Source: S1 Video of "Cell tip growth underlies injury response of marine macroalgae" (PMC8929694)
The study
The authors cut the thalli of many red, brown and green seaweeds collected near a marine laboratory in Japan and followed the cut sites for up to 21 days. They then filmed four species at the cellular level after severing.

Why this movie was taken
It is the live-imaging record for Colaconema codicola, a filamentous red alga kept in laboratory culture. Thalli were cut into pieces under 2 mm, incubated for 30 min with Hoechst 33342, which stains DNA and also the cell wall, and injected into a 15 µm high microfluidic device. Imaging was by spinning-disc confocal microscopy (405 nm laser, 40× lens, single focal plane) at 23°C. Left panel: Hoechst fluorescence, white on black. Right panel: the same field, apparently in transmitted light (not stated in the caption). The printed clock runs from 0 to 900 min; 31 frames imply about 30 min per frame. The delay between cutting and 0 min is not given. Scale bar 10 µm. An arrow added by the authors may appear.

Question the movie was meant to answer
What do the cells near a cut, their walls and their nuclei do in the hours after severing?

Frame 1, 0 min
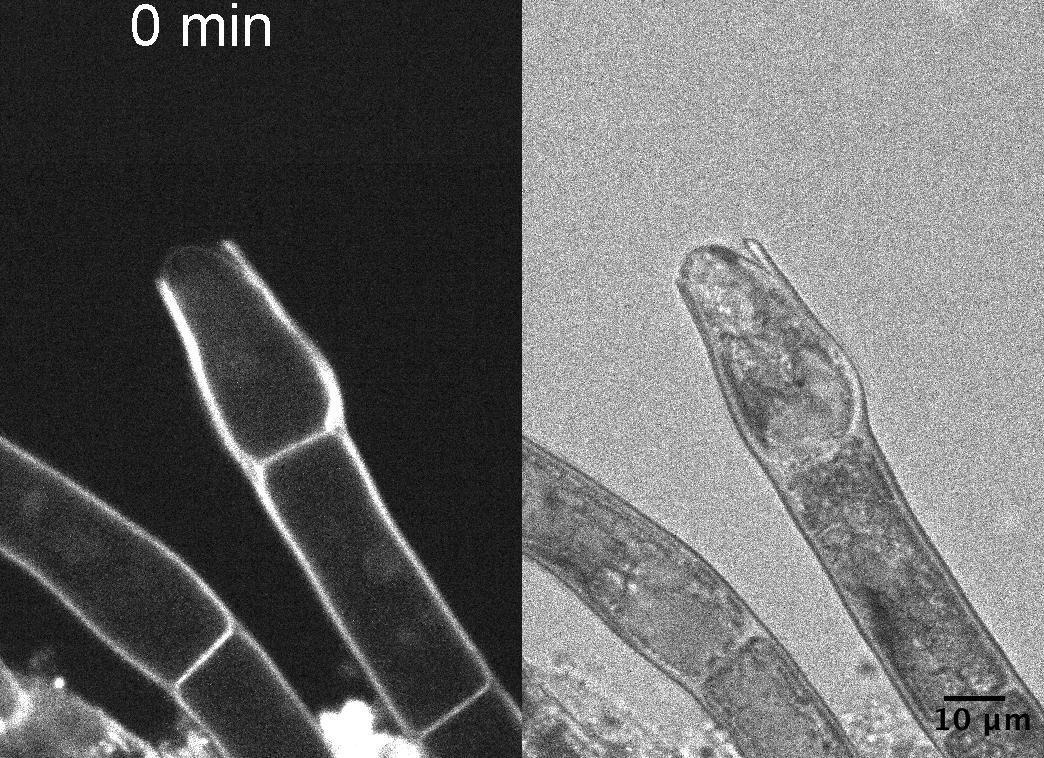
Colaconema codicola grows as filaments of cells joined end to end, each in its own wall and separated from the next by a cross-wall. In red algae of this group, growth is mainly by division of tip cells, and neighbouring cells are linked through the cross-wall by a plugged pit connection. Severing therefore opens one compartment and removes the tip. The cells left behind must keep their contents in, hold turgor and, if they are to regrow, make a new growing end. The movie asks how walls and nuclei behave while that happens.

One filament ends in what is probably the cut site: the strongly Hoechst-stained side walls stop abruptly, and a rounded dome with only a faint outline rises in the opening. The end is thus already covered, by membrane, very thin new wall or coagulated cytoplasm; staining alone cannot say which. The compartment still holds granular contents and a soft, round Hoechst patch near its middle, probably its nucleus, so it has not simply emptied. It could be the injured cell, resealed, or a neighbour bulging into a dead cell's wall sleeve, as repair cells do in the red alga Griffithsia [PMC9266221]. Its thickened flank fits either reading. Behind it, an intact cross-wall separates a filled cell with a similar faint patch. The adjacent filament also looks intact within this field. Whether the end cell is alive remains open.

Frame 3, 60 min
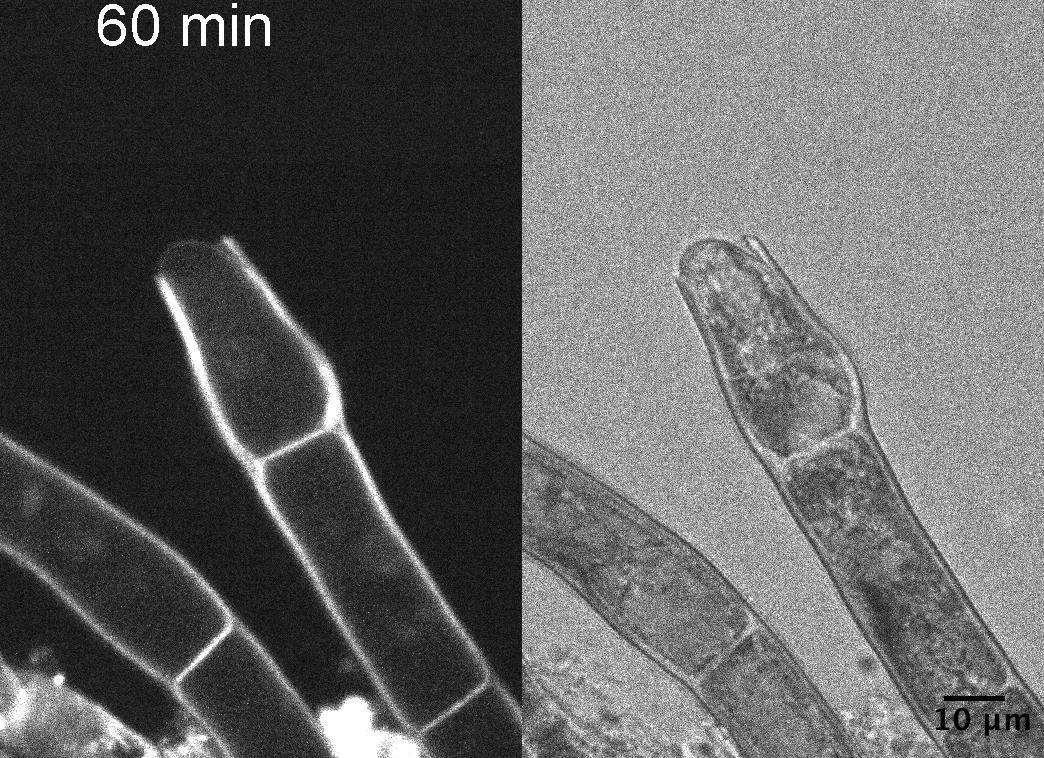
The end cell now looks more likely to be alive and holding itself closed than a passive plug of coagulated cytoplasm. Its granular contents, probably plastids and cytoplasmic strands around vacuoles, take up a new arrangement by 30 min and another by 60 min, while a clear compartment, probably a vacuole, persists next to the cross-wall. Active cytoplasmic movement would explain this, though slow settling or a small focus shift could contribute.

The dome over the opening keeps its contents in and looks slightly rounder and smoother, as expected if turgor presses a sealed surface outward. Any advance past the broken wall rims is under about 1 µm, too little to call growth. Its Hoechst outline is a little easier to trace as a continuous arc, perhaps early wall deposition, but still far weaker than the old side walls. No new cross-wall or nuclear division is visible, so the cell seems to be maintaining its seal before any regrowth.

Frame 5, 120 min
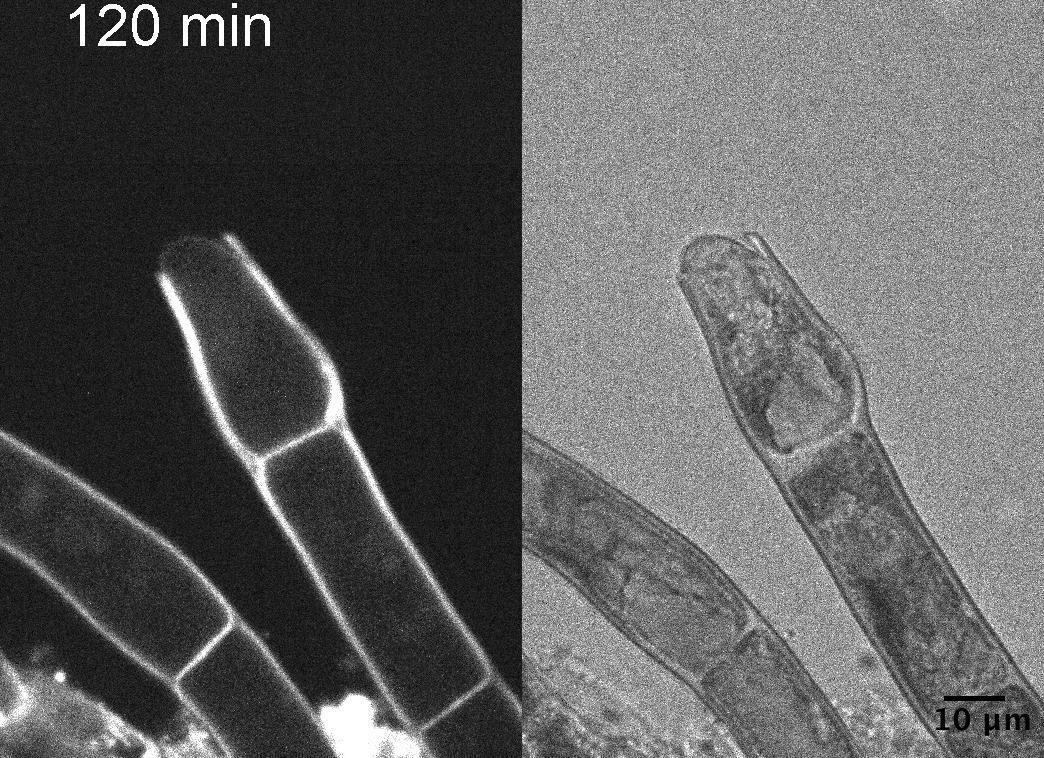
The end cell keeps its seal and reorganises its interior rather than growing. The clear compartment beside the cross-wall, probably a vacuole, becomes larger and more sharply bounded by 90 min and stays so at 120 min, with dark, plastid-rich cytoplasm squeezed along its flanks and strands crossing toward the side wall. Vacuole fusion or water uptake would do this and could help restore turgor after wounding. A vacuole rotating into the focal plane, or swelling in a failing cell, could look similar, but the cell keeps changing its internal layout without leaking, which still favours a living cell.

The dome has not advanced relative to the broken wall rims, and its Hoechst outline remains far fainter than the old walls, so the early wall deposition suggested before gains no support. The faint patch in the cell behind the cross-wall, probably its nucleus, stays in roughly the same place, and neither filament shows a nuclear division or new cross-wall.

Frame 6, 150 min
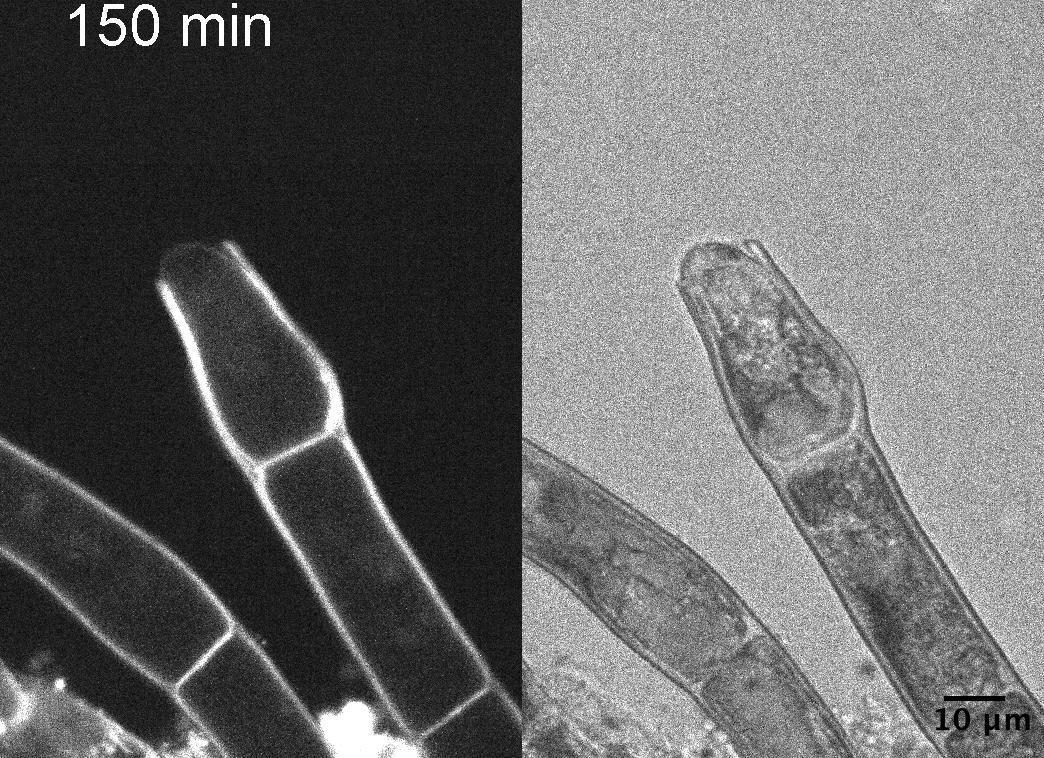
The end cell keeps remodelling its interior behind an intact seal. The clear compartment beside the cross-wall, probably a vacuole, becomes smaller and less sharply bounded, and dark, plastid-rich cytoplasm now crosses above it. The enlargement described at 120 min was therefore not lasting, which weakens both steady water uptake and progressive swelling of a failing cell. A mobile vacuole reshaped by cytoplasmic movement fits better, although in a single plane it may simply have rotated partly out of view. The intact cell behind the cross-wall also rearranges its contents, so this motion is not a specific wound response.

At the dome, a thin, darker cap now lies between the surface and the granular interior. It could be cytoplasm gathering at the future growing end, but a slight focus change could produce it too. The dome and wall rims shift together as the filament drifts, so there is still no clear outgrowth, and the dome's Hoechst outline stays faint. No nuclear division or new cross-wall appears.

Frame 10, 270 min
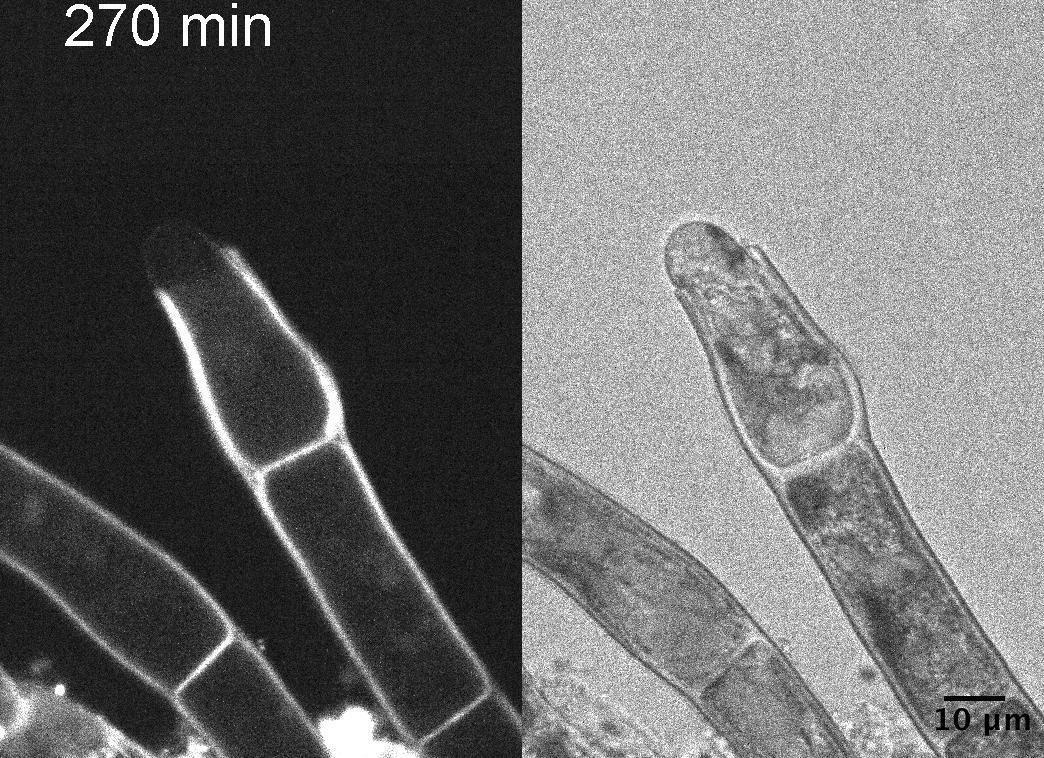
The end cell has moved from holding its seal to pushing out a new tip. The dome stays level with the broken wall until about 180 min, then emerges slowly and advances fastest towards 270 min, gaining roughly 4-5 µm relative to the rims. Unlike the earlier shifts, this is real outgrowth, and the smooth, rounded, cytoplasm-filled projection suggests turgor-driven extension of a soft new wall. Passive bulging of a weak seal is possible, but without bursting or emptying it is less likely.

The protrusion is almost unstained, and the faint haze inside the old cell stops where the old wall ends. The new surface was probably made largely after the Hoechst treatment, so I was wrong to count weak staining as evidence against wall deposition.

Granular cytoplasm extends into the tip, with a darker patch near its apex, while the basal vacuole clears and is crossed by strands again. No nuclear division or cross-wall is visible, so this is extension of an existing cell.

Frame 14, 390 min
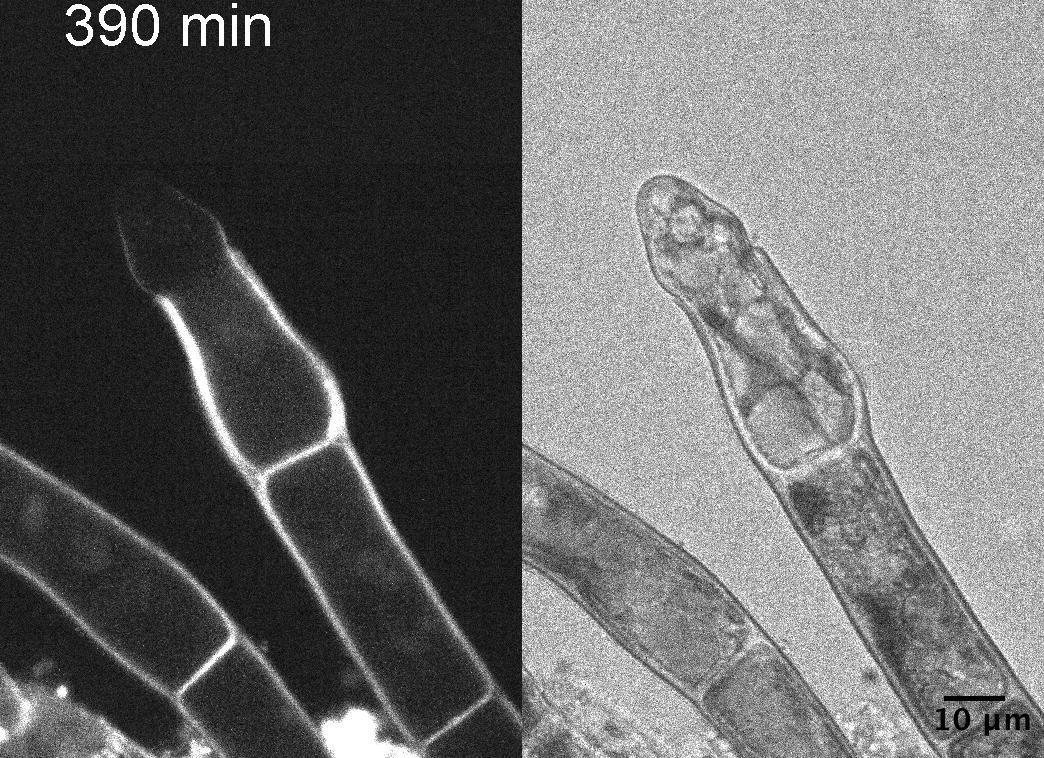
The end cell is now elongating in earnest, pushing its new tip about another 8-10 µm beyond the broken wall rims, at a fairly steady 4-5 µm per hour, close to the roughly 4 µm per hour of tip cells in the red alga Neopyropia [PMC8888420]. The cross-wall behind stays put, so the cell itself is lengthening. The dome has become a tapered projection with a narrower apex, and a passive bulge would more likely swell evenly. Turgor pushing on a wall softest at the tip fits better.

A faint Hoechst outline now follows the projection's flanks and fades toward the apex, as expected if the flanks carry older, thicker wall and the tip the newest. Some residual dye may therefore still be reaching new wall, which qualifies my view that it went unstained simply because it formed after treatment.

The cell's probable nucleus, a soft Hoechst patch, becomes easier to see from 300 to 360 min and now lies about 11 µm behind the rims, some 5 µm nearer the growing end than at the start, so it may be following the tip. Clear compartments, probably vacuoles, become more numerous and sharply bounded, with small ones in the tip, and probably fill much of the added volume. No nuclear division or cross-wall appears.

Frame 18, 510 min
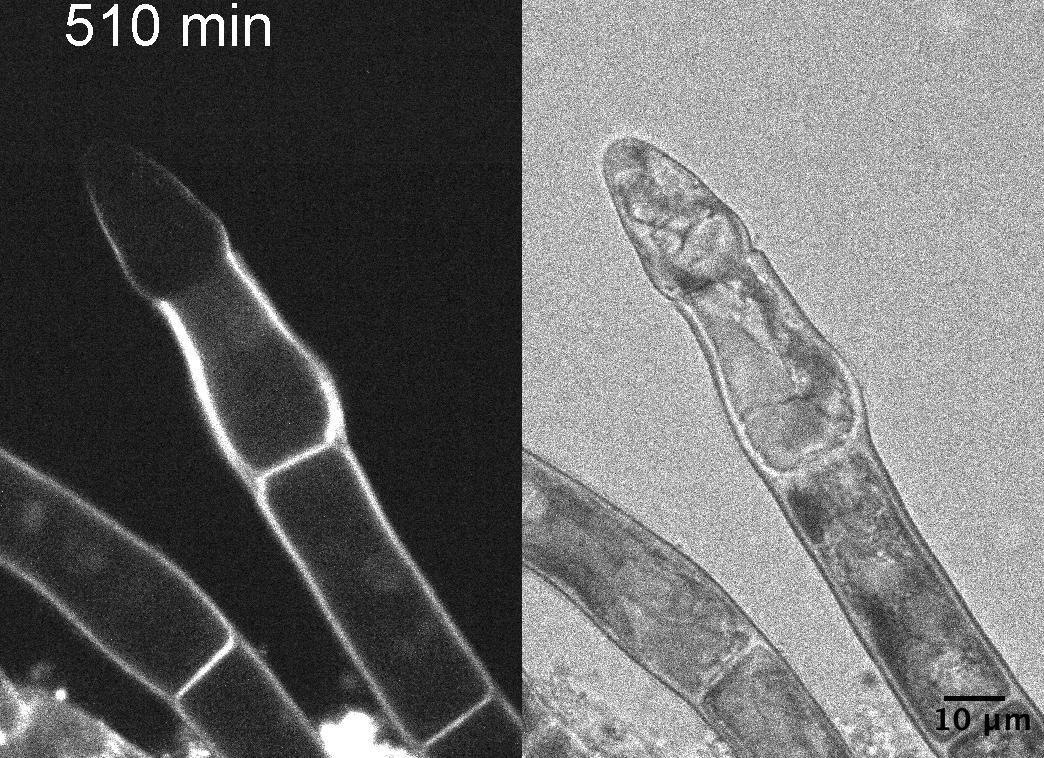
The end cell keeps elongating at its tip, adding about 9 µm in two hours. The average rate matches the earlier 4-5 µm per hour, but growth is slow at first and picks up toward 510 min. The broken wall rims and the cross-wall stay put, and the projection's base barely widens while its outline becomes a longer, smoother cone. Expansion therefore appears concentrated near the apex, probably by turgor stretching wall that is still soft there. The Hoechst outline remains clearest along the flanks and fades at the apex, consistent with older wall behind and newer wall ahead.

Dense, probably plastid-rich cytoplasm collects at the projection's base and mixes with clear compartments farther out, while clear space widens along one side of the old cell. Vacuole expansion probably supplies much of the new volume as cytoplasm moves forward.

The dark band across the neck has no Hoechst line, so it is probably cytoplasm rather than a new cross-wall. No nuclear division is visible, and the cell behind does not lengthen.

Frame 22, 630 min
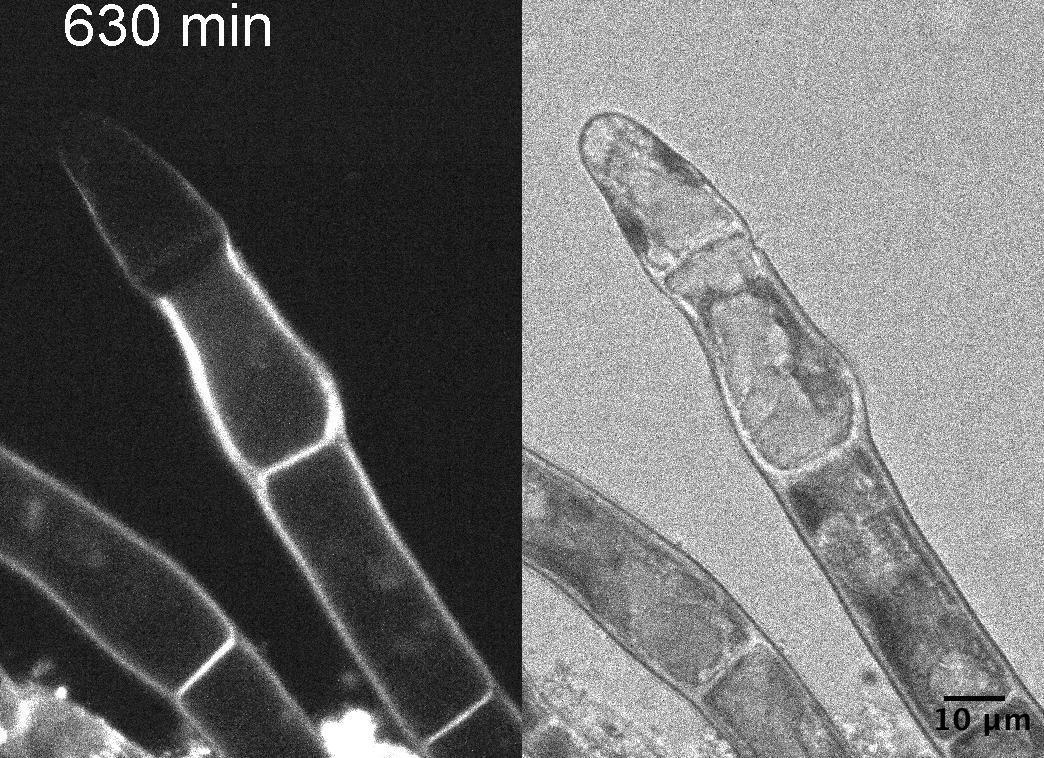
The end cell has divided: a new cross-wall now closes off the regrown projection as a separate tip cell. Until 510 min the probable nucleus is a soft Hoechst patch about 12 µm behind the broken rims. At 540 min, marked by the authors' arrow, it is a compact spot about three times brighter above the surrounding haze, some 6 µm nearer the rims. This probably shows chromosomes condensed for mitosis. In the study's movie of another red alga, Dasya, similar arrows mark condensed chromosomes about 30 min before a septum appears. The patch is broader and dimmer at 570 min, and by 600-630 min only weak signal remains, farther back in the old compartment. Separating daughter nuclei are not resolved.

A complete partition spans the neck by 600 min and persists, gaining a faint Hoechst line by 630 min. In Neopyropia the septum furrows inward and probably leaves a central pit connection [PMC8888420]; neither is resolved here. The wall forms about 4 µm beyond the broken rims, level with the original dome, so nearly all the new growth goes to the tip cell and the old compartment becomes subapical.

The tip gains about 5 µm, nearly all before 570 min, then almost stops as the partition appears. Dasya's tip also pauses around a septation, so division itself may interrupt extension. The neck cytoplasm noted at 510 min may have been gathering at the future division site.

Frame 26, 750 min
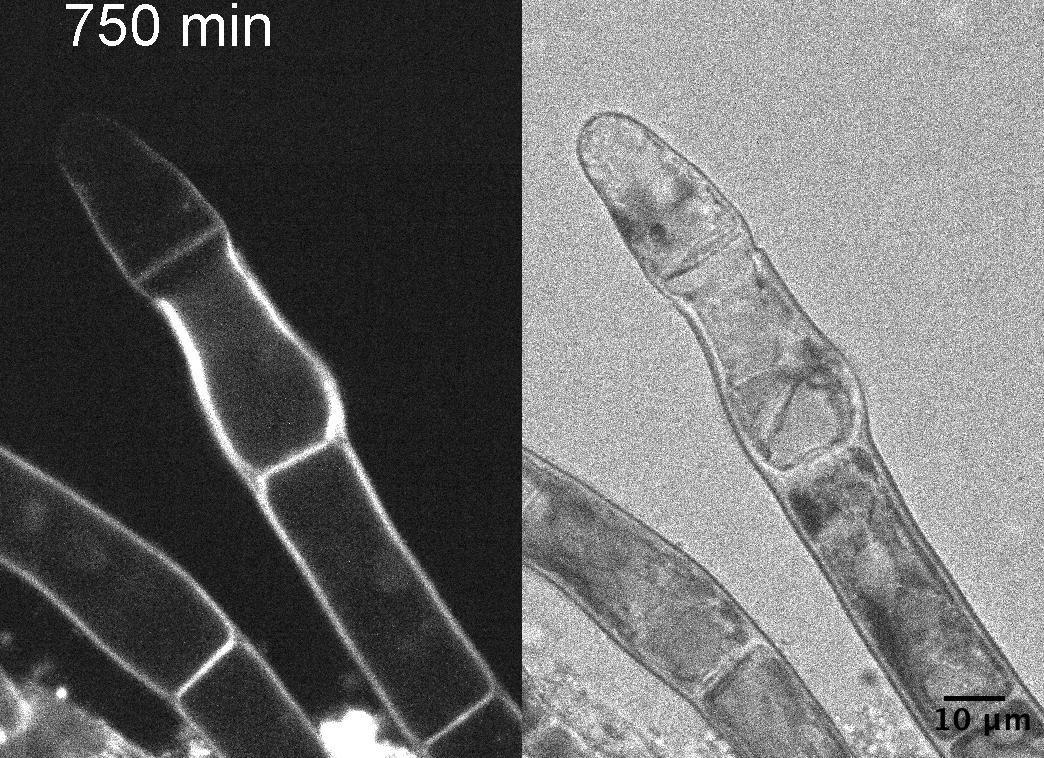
The new cross-wall is now maturing while tip growth stays paused. Its Hoechst line strengthens steadily from 660 min and by 750 min is a continuous bar, about as bright as the tip cell's own flanks. Both daughter cells are probably adding wall material to this shared partition; in Neopyropia, vesicles keep gathering at the septum after the cytoplasm is fully divided [PMC8888420]. New wall taking up stain this late supports residual or redistributed dye. No gap or pit plug is resolved, though a small one could lie outside this plane.

The tip cell gains no measurable length over these two hours. The pause thus outlasts completion of the partition, weakening my suggestion that division alone caused it. In the Dasya movie, extension resumes within about an hour of septum appearance, so this pause is unusually long by that comparison. Slow rebuilding of turgor or cytoplasm, or light stress from imaging, remain possible.

Both daughters look alive: the tip cell shifts its dense cytoplasm from its flanks toward its middle and base, while the subapical cell's large clear space becomes partitioned by strands converging on a dense region at one side. A distinct Hoechst patch beside that hub at 690 min, much weaker at 720-750 min, is probably this cell's nucleus, back near mid-cell and moving in and out of the focal plane. No patch of that size appears in the tip cell.

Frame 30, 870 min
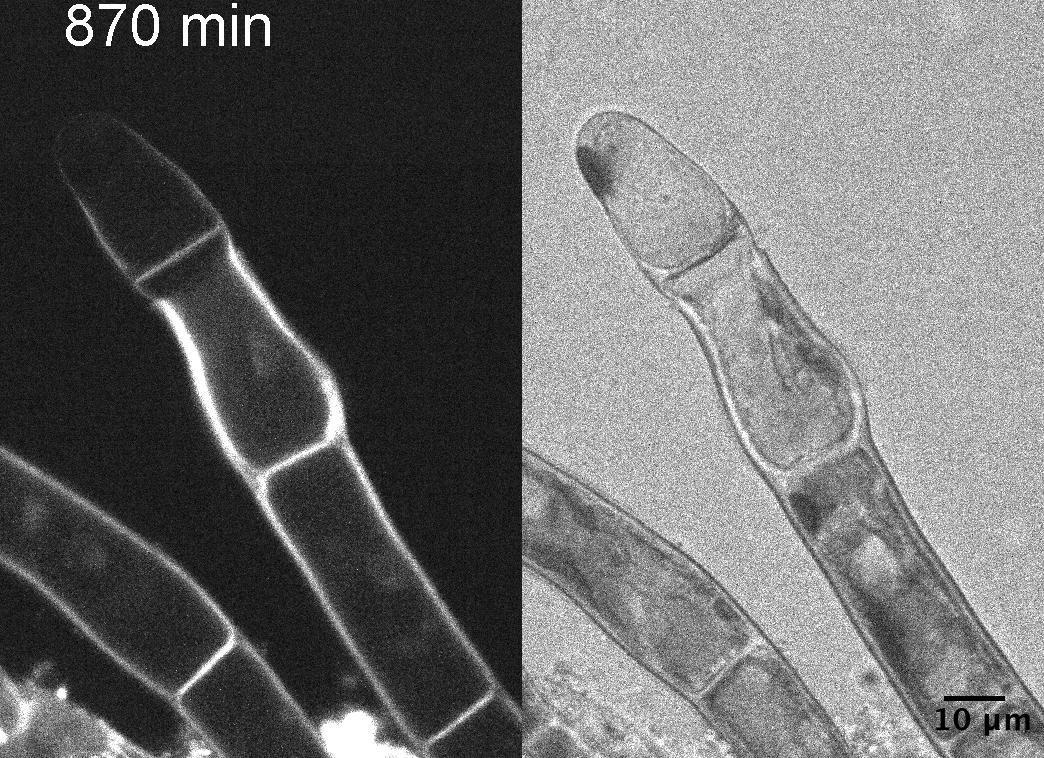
The tip cell has moved its dense, probably plastid-rich cytoplasm from base to apex without resuming growth. This material forms a band across the lower half at 780 min, spreads by 810 min, caps the apex at 840 min and becomes a compact patch on one apical flank by 870 min. A single clear compartment, probably a merged or enlarged vacuole, takes over the space behind. Apical cytoplasm could be preparing renewed tip growth, but its clumping to one side could also reflect light or confinement stress. The cell's length is unchanged, extending the pause to about five hours.

The subapical cell loses its converging strands, and its dense cytoplasm spreads along one flank. The Hoechst patch seen beside the hub at 690 min can be followed again through 780-840 min, shifting by a few micrometres, and is distinct at 870 min. Its persistence supports a nucleus kept near mid-cell beside the dense cytoplasm. The new cross-wall's Hoechst line becomes about half as bright again as at 750 min and now clearly outshines the tip cell's flanks, consistent with continued maturation. No further division is visible.

